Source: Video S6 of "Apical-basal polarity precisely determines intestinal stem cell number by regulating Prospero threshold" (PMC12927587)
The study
The authors use lineage tracing and ex vivo live imaging of Drosophila pupal midguts to ask how cell polarity and the cell-fate factor Prospero (Pros) set the number of intestinal stem cells.

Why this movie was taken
It is one of three movies of successive stages of the stem cell lineage after RNAi knockdown of miranda (mira), which encodes an adaptor that binds Pros. This one follows an enteroendocrine mother cell (EMC), probably at about 52 h after pupal formation at 30°C. Green is Pros tagged with GFP at its own gene; red is membrane tdTomato driven by esg-Gal4 in the lineage. Left panel: red and green merged; right panel: green alone. Confocal z-stacks of dissected guts were taken every 60 s; the printed clock runs from 00:00 to 00:30, apparently hours:minutes, so about 30 min. Scale bar 10 µm.

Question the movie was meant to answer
When mira is knocked down, where is Pros:GFP in an EMC over time, and how is it distributed when the cell divides?

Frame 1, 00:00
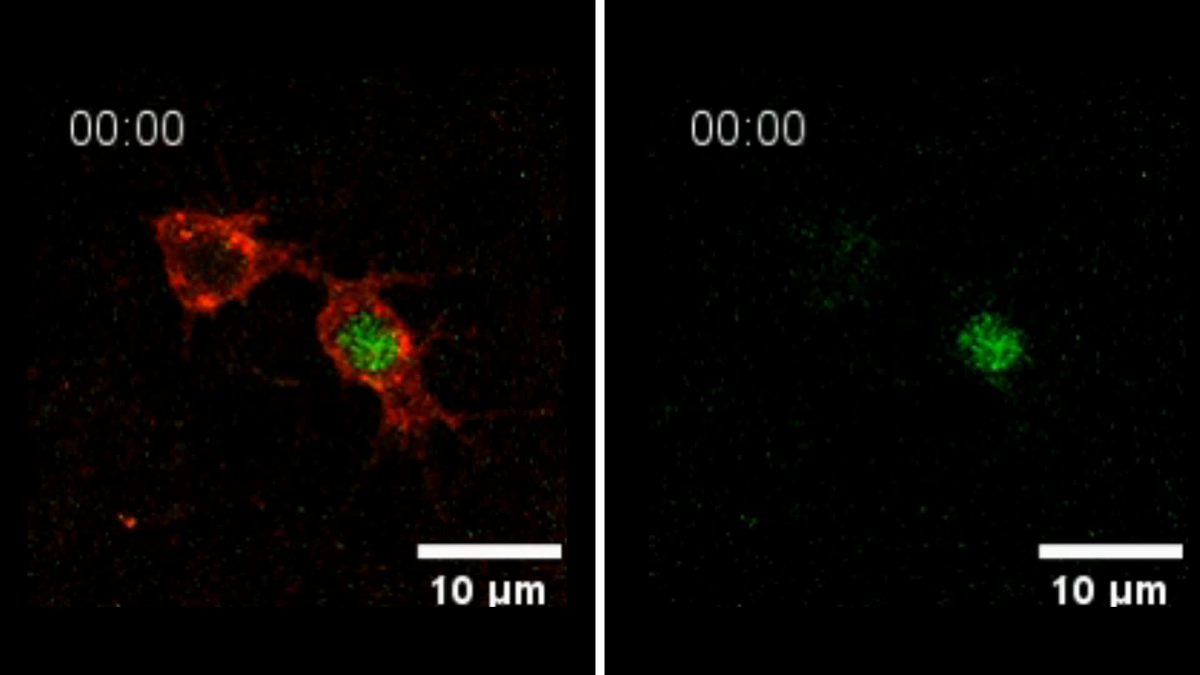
These two cells belong to the intestinal stem cell lineage of the pupal midgut, in which esg-Gal4 drives membrane tdTomato. Prospero (Pros) is a homeodomain transcription factor that pushes cells toward enteroendocrine fate. An EMC accumulates Pros and normally divides symmetrically, at about this age (PMC10701448), to give two enteroendocrine cells. In larval neuroblasts the adaptor Miranda holds Pros at the cortex even in interphase and in a basal crescent in mitosis; without Miranda, Pros builds up in the interphase nucleus (PMC5783611). Knocking down mira here asks where Pros goes in an EMC without that tether, and whether division shares it evenly.

The presumed EMC is in interphase. Pros:GFP fills a compact nucleus about 4 µm across, surrounded by cytoplasm and membrane, with little signal at the cortex. EMCs in apparently control companion movies also keep Pros nuclear at this stage, so this placement is probably normal, and the frame cannot show how complete the knockdown is. The EMC is still elongated, about 12 µm long and 6 µm wide, with thin processes and no mitotic rounding. Its neighbour has only a faint, nucleus-like trace of Pros:GFP, about a tenth of the EMC's or less, and touches it through a slender extension. A Pros-low cell beside an EMC fits the newly formed stem cell, but their shared ancestry is not shown.

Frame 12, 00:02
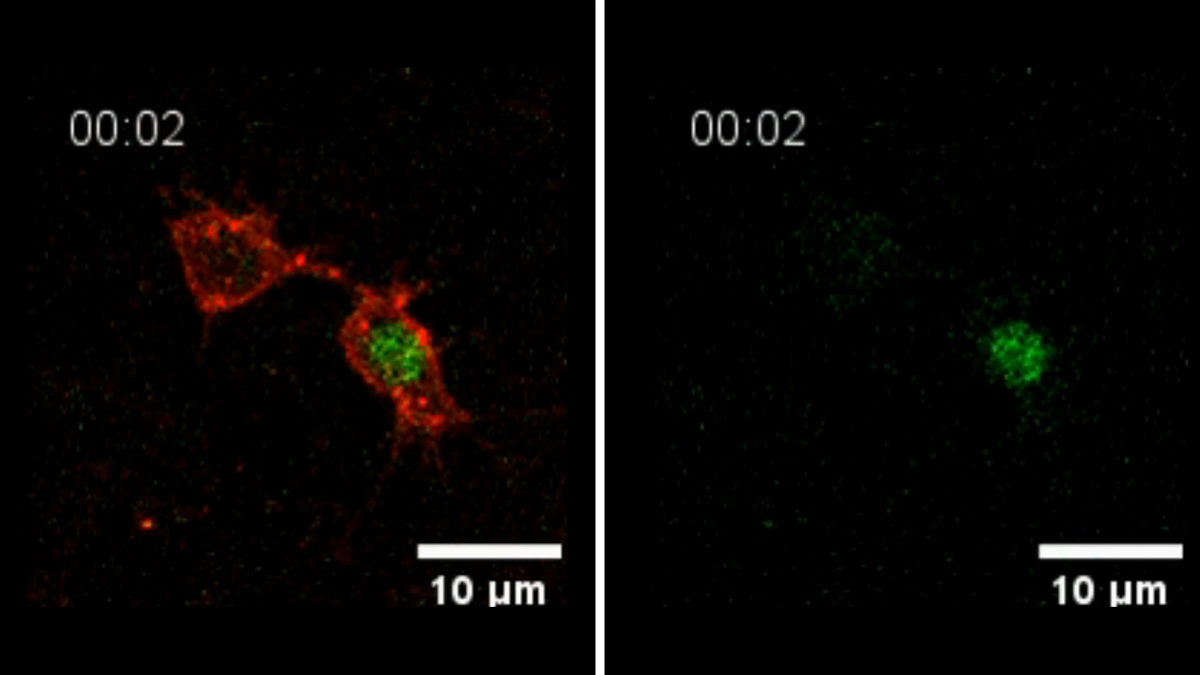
The EMC is still in interphase, with Pros:GFP confined to the nucleus and no crescent at the cortex. The nuclear envelope is therefore probably still intact: once it breaks down, Pros should spread through the cytoplasm. Small differences in Pros:GFP texture and brightness are within the noise.

What changes is the cell surface. Both cells remodel their fine processes within a minute or so: the EMC's long side process near the neighbour-facing end shortens, fingers at its opposite end appear and then thin out, and the neighbour sprouts short spikes. This speed fits actin-driven filopodia, probably probing the surrounding tissue. The link between the cells also narrows to a thin, beaded strand, as membrane under tension can do, although a small focus shift could exaggerate this. The EMC body remains elongated, so the shortening may be ordinary turnover rather than the start of mitotic rounding. Both cells shift together with a nearby speck, which indicates gut movement, not migration.

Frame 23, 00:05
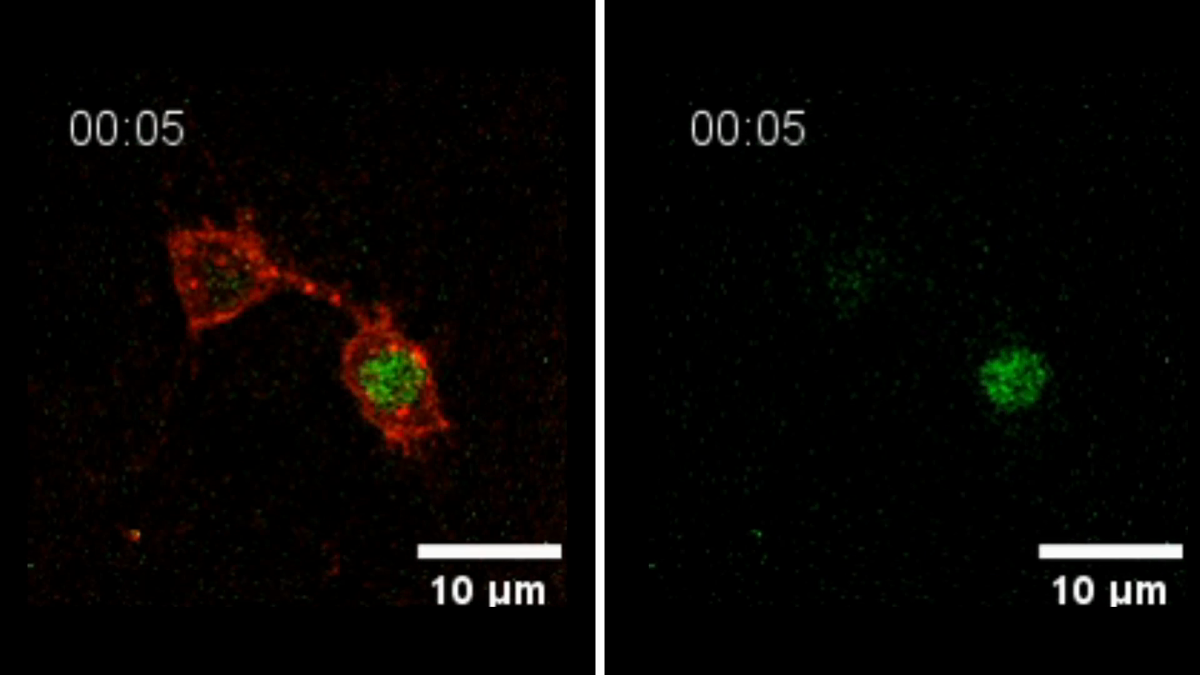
The EMC is drawing in its far end and becoming more compact, which may be the start of mitotic rounding. Between about 00:02 and 00:05 the tapering end away from its neighbour loses its long fingers, and the cell's long axis shortens from about 12 to 10 µm while its width barely changes, leaving an oval body with a short, blunt tip. In other cells, rounding begins when adhesions loosen and cortical actomyosin tightens, often before the nuclear envelope breaks down. That would fit here and makes ordinary process turnover a less complete explanation, though a focus shift could hide thin fingers. The neighbour stays angular.

Pros:GFP remains inside the nucleus, with no cytoplasmic haze or cortical crescent, so the envelope has probably not broken down and Pros partitioning cannot be judged yet. The thin, beaded link persists and lengthens by about 1 µm, as if the EMC's body is retracting from its end of the link while the contact holds.

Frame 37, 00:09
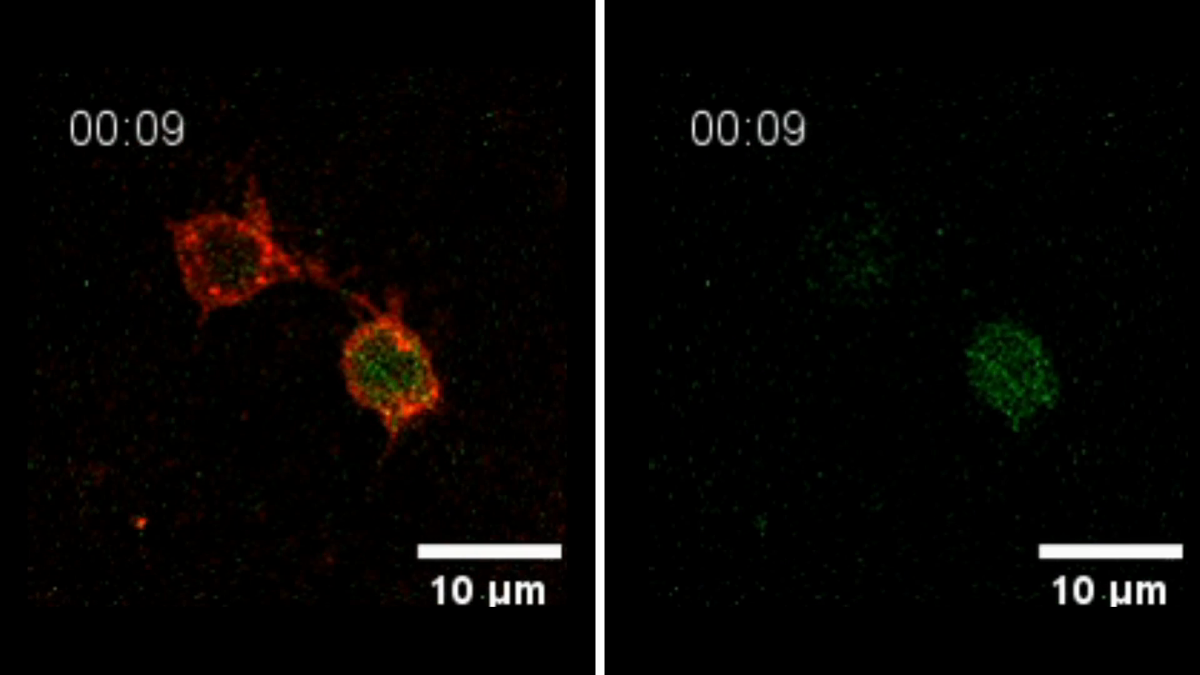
The EMC has entered mitosis: its nuclear barrier has opened and Pros has escaped into the whole cell. Rounding comes just before: between 00:06 and 00:07 the long axis drops from about 10 to 9 µm while Pros:GFP is still mostly nuclear, though its edge is blurring. By 00:08 Pros reaches the membrane, and at 00:09 it fills a body 6-7 µm across at about half the peak intensity. The whole-cell signal falls only about a tenth, so the same protein pool is being diluted rather than destroyed. In fly cells the envelope can become leaky early in mitosis without fully disassembling, and that would be enough here. One small Pros:GFP focus stands out at 00:08 and is gone at 00:09.

The thin process at the EMC's far end resembles a retraction fibre, and the link to the neighbour persists as a faint strand.

Pros:GFP is brighter inside the cell than at its edge, with no crescent. This does not by itself report loss of the Mira tether, because Pros also spreads through the cell in two companion EMCs that are apparently controls. The neighbour keeps its trace of Pros and shows no rounding.

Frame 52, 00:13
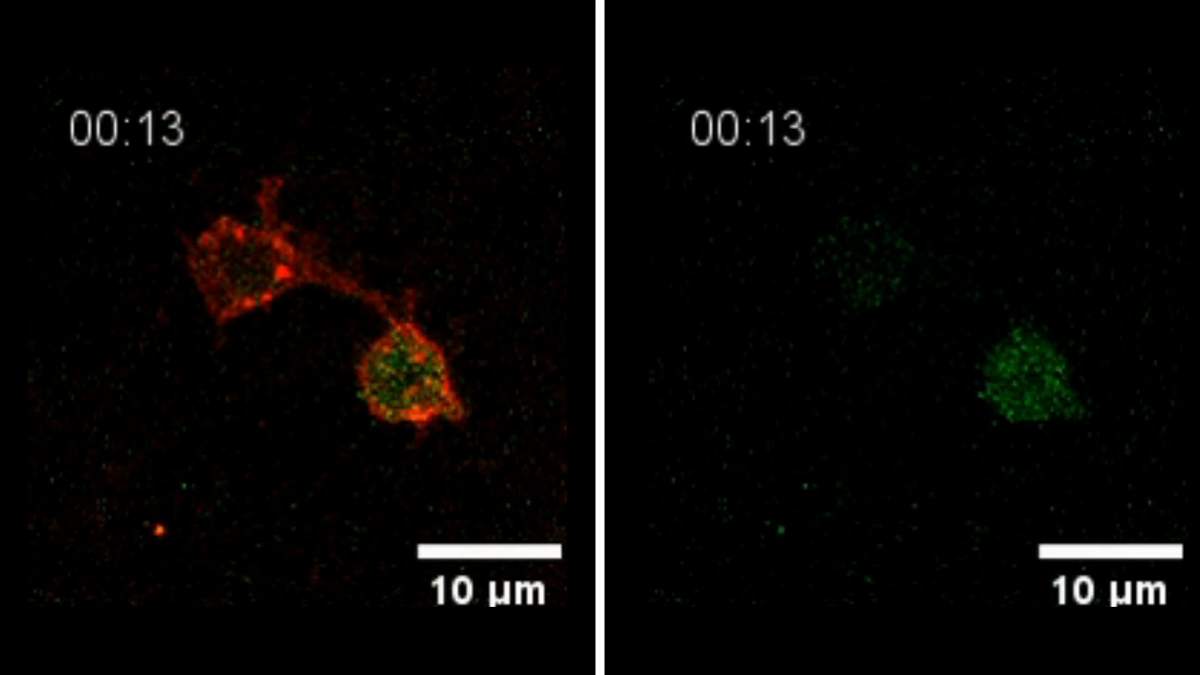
The EMC remains in mitosis before cytokinesis, probably at prometaphase or metaphase while its chromosomes attach to the spindle, though neither chromosomes nor spindle are labelled. Its body is nearly circular by 00:11, apart from small processes, and no cleavage furrow appears by 00:13.

Pros:GFP stays spread through the whole cell for these four minutes, with no lasting crescent: even the brightest stretch of edge stays dimmer than the cell's centre. Tethering would look different. In an apparently control companion movie, a mitotic stem-like cell has a Pros crescent two to four times brighter than its centre. Yet the EMC beside that cell is as diffuse as this one. Diffuse Pros therefore fits a missing Mira tether but is also how an EMC seems to behave with Mira present.

At 00:12 the EMC pushes out a small tip on the side away from its neighbour, still there at 00:13. Pros:GFP enters it, so it is a cytoplasm-filled protrusion, perhaps a bleb driven by cortical pressure, rather than selective Pros sorting. The link to the neighbour persists, so rounding has not broken this contact.

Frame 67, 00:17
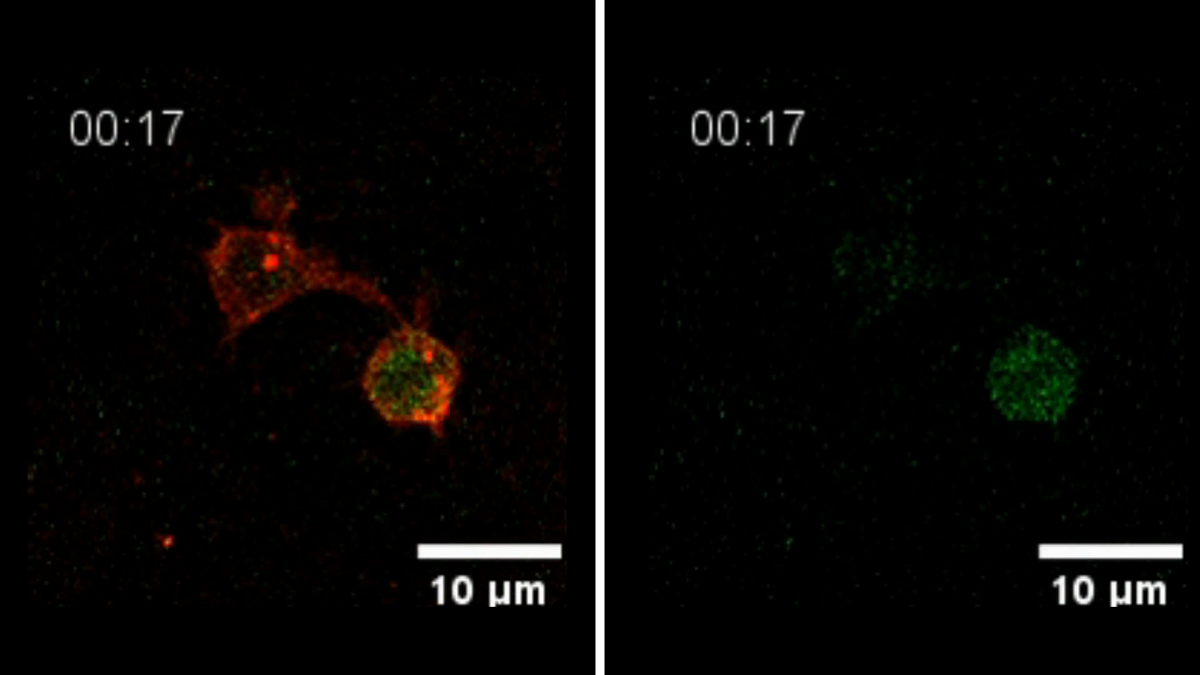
The EMC remains in mitosis before cytokinesis, about nine minutes after Pros left the nucleus. It stays round, without elongation or a furrow, so its spindle is probably still attaching and aligning chromosomes; neither structure is labelled. Nothing here points to a delay: two apparently control EMCs in companion movies took about 27 minutes from Pros release to furrowing.

Pros:GFP remains spread through the cell, still brighter inside than at the edge, with no lasting crescent. The companion EMCs look the same, so this describes how Pros lies in an EMC without showing an effect of the knockdown. A diffuse pool would give each daughter a similar share if the division is even.

The tip on the EMC's far side withdraws by 00:14, and a smaller one forms nearby at 00:15-00:16 and shrinks by 00:17. Such cycling fits blebbing, or remnants of the retracted process being reabsorbed. tdTomato-rich membrane stays concentrated there without matching Pros:GFP enrichment, suggesting folded or stored membrane rather than a Pros-holding domain.

The neighbour remains angular and linked to the EMC. Its bright membrane spot, perhaps an endosome, shifts from the base of the link into the cell body.

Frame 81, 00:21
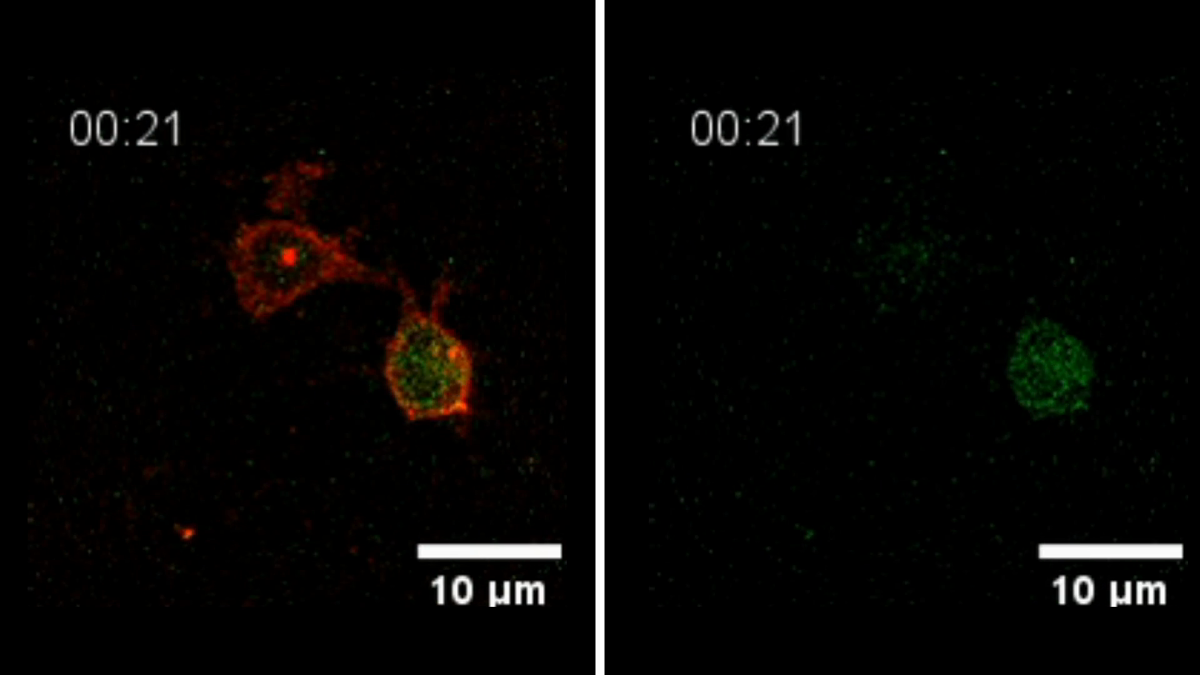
The EMC is still undivided about 13 minutes after Pros left the nucleus, but its shape is starting to change, perhaps as it nears anaphase. Nearly circular at 00:17 (about 7.5 by 7.0 µm), it becomes slightly narrower and longer by 00:19 and reaches about 8.1 by 6.4 µm at 00:21, with its long axis running roughly from the neighbour-facing end to the far tip. Anaphase spindle elongation could do this, but with no furrow and no labelled spindle, so could pull from the attached processes or a tilt of the cell; the change is no larger than the brief ones made by the earlier tips.

Pros:GFP still fills the cell without a lasting crescent at either end. If this is the division axis, Pros shows no clear bias along it just before partitioning. That is expected for protein not held at the cortex, whether because mira is knocked down or because EMCs do not hold Pros there anyway. Equal inheritance remains to be seen.

The link and a second process still form a fork at the EMC's neighbour-facing end, so contact survives mitosis so far. The neighbour pulls in its trailing spike but keeps only a trace of Pros and shows no mitotic rounding.

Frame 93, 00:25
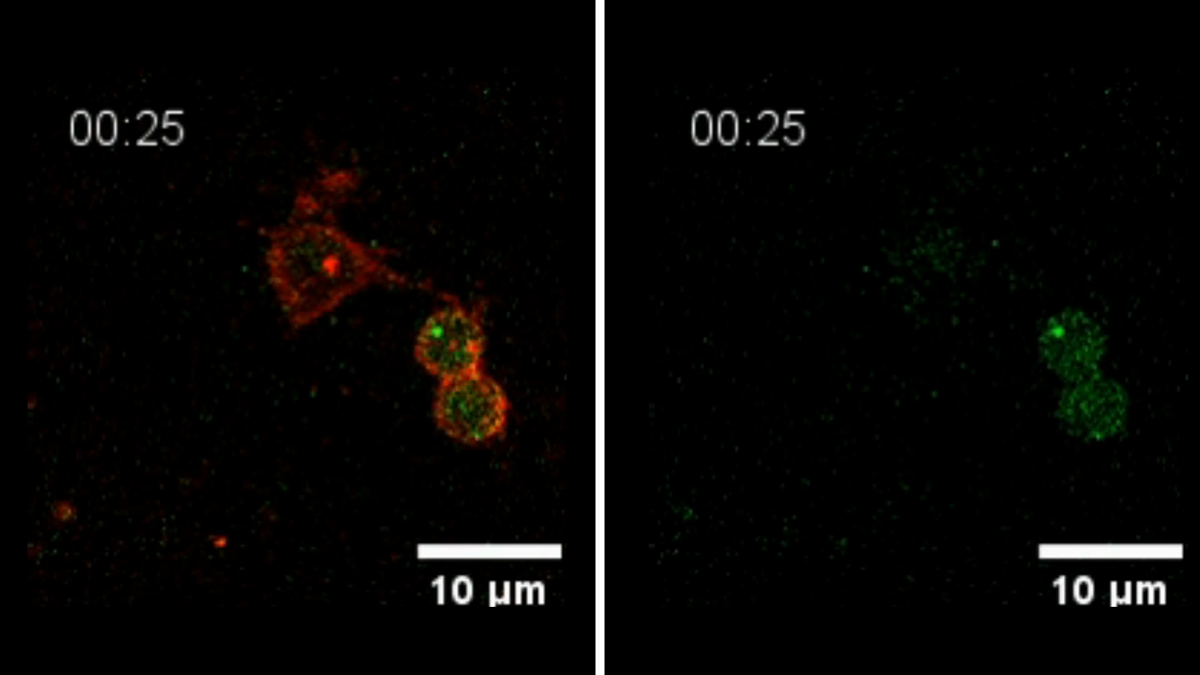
The EMC divides, and both daughters inherit Pros. At 00:22 it stretches to about 10 µm along the axis from the neighbour-facing end to the far tip, as expected of anaphase spindle elongation, which supports that axis as the division axis. A furrow cuts its middle by 00:23, probably driven by an actomyosin ring, about 15 minutes after Pros left the nucleus. By 00:25 two round daughters, each 5-6 µm across, meet at a narrow neck where tdTomato membrane had gathered at 00:24; final separation cannot be judged.

The daughters have similar sizes and roughly equal total Pros:GFP, varying by up to about a quarter either way between time points, with no crescent at either pole. This is the even sharing expected of a diffuse pool, but apparently control EMCs in companion movies do the same. One exception is a small Pros:GFP focus that appears at 00:22 and stays with the neighbour-side daughter. It holds only about 3-4% of the cell's signal. Similar foci occur in the companion EMCs, so it need not come from the knockdown; it could be an aggregate, a condensate or a vesicle. Pros has not yet clearly condensed into new nuclei.

The neighbour remains linked to the nearer daughter, so this contact survives division and passes to one cell.

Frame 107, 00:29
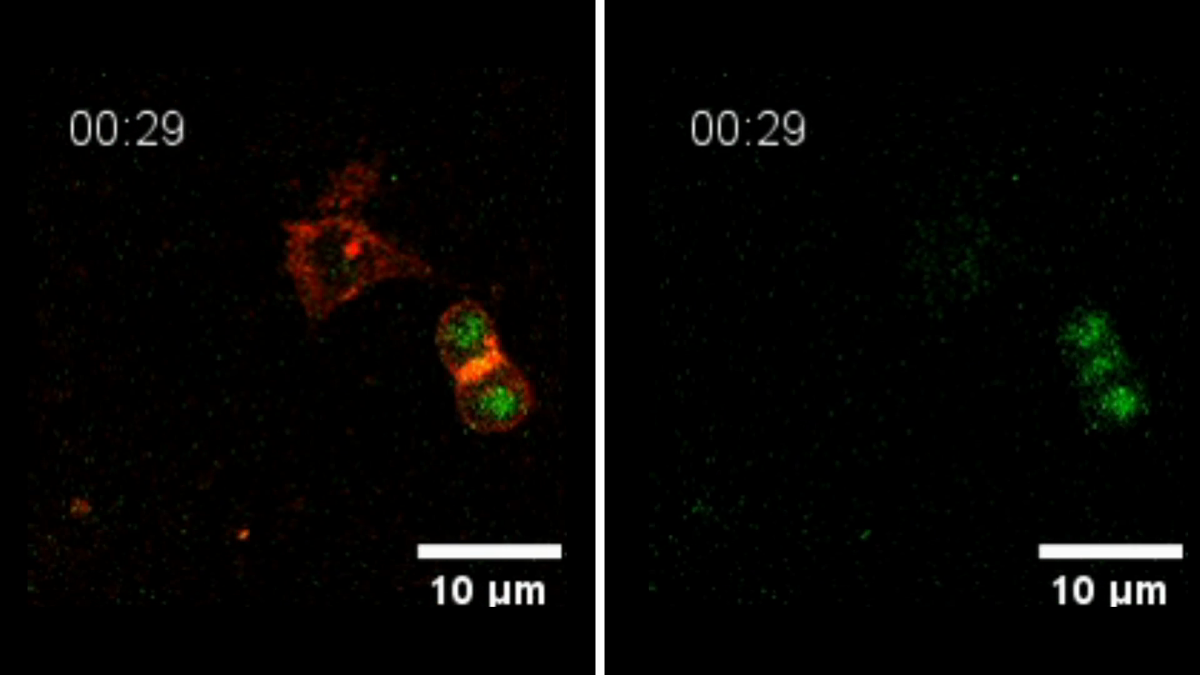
Both daughters are rebuilding working nuclei and taking Pros back in. Pros:GFP is still diffuse at 00:26, begins to gather centrally at 00:27-00:28, and by 00:29 forms a compact region in each cell with a clearer cytoplasmic rim, about 20 minutes after it escaped and 6 minutes after furrowing. Envelope resealing and renewed import would explain this; sister nuclei in an apparently control EMC refill at the same pace. The far daughter looks slightly brighter and more compact, with about 10% more signal in its nuclear region, but its nucleus may simply be ahead or better focused. With Pros nuclear in both, the division looks broadly symmetric, as expected if both become enteroendocrine cells; fate itself is not shown. The small Pros:GFP focus fades by 00:27, so it was not a lasting store.

The narrow neck becomes a flatter interface, modestly wider and about 1.5 times richer in tdTomato than at 00:25, suggesting that the sisters spread their contact after furrowing. The Pros:GFP channel also brightens there. Equally bright tdTomato in the neighbour gives only about a fifth as much, so bleed-through alone is unlikely; some Pros may linger between the nuclei. It sits between the sisters, so it is not a crescent inherited by one of them.

The neighbour's process shortens and a gap opens after 00:26, reaching about 2 µm at 00:29, so the link has probably broken or become too thin to see.

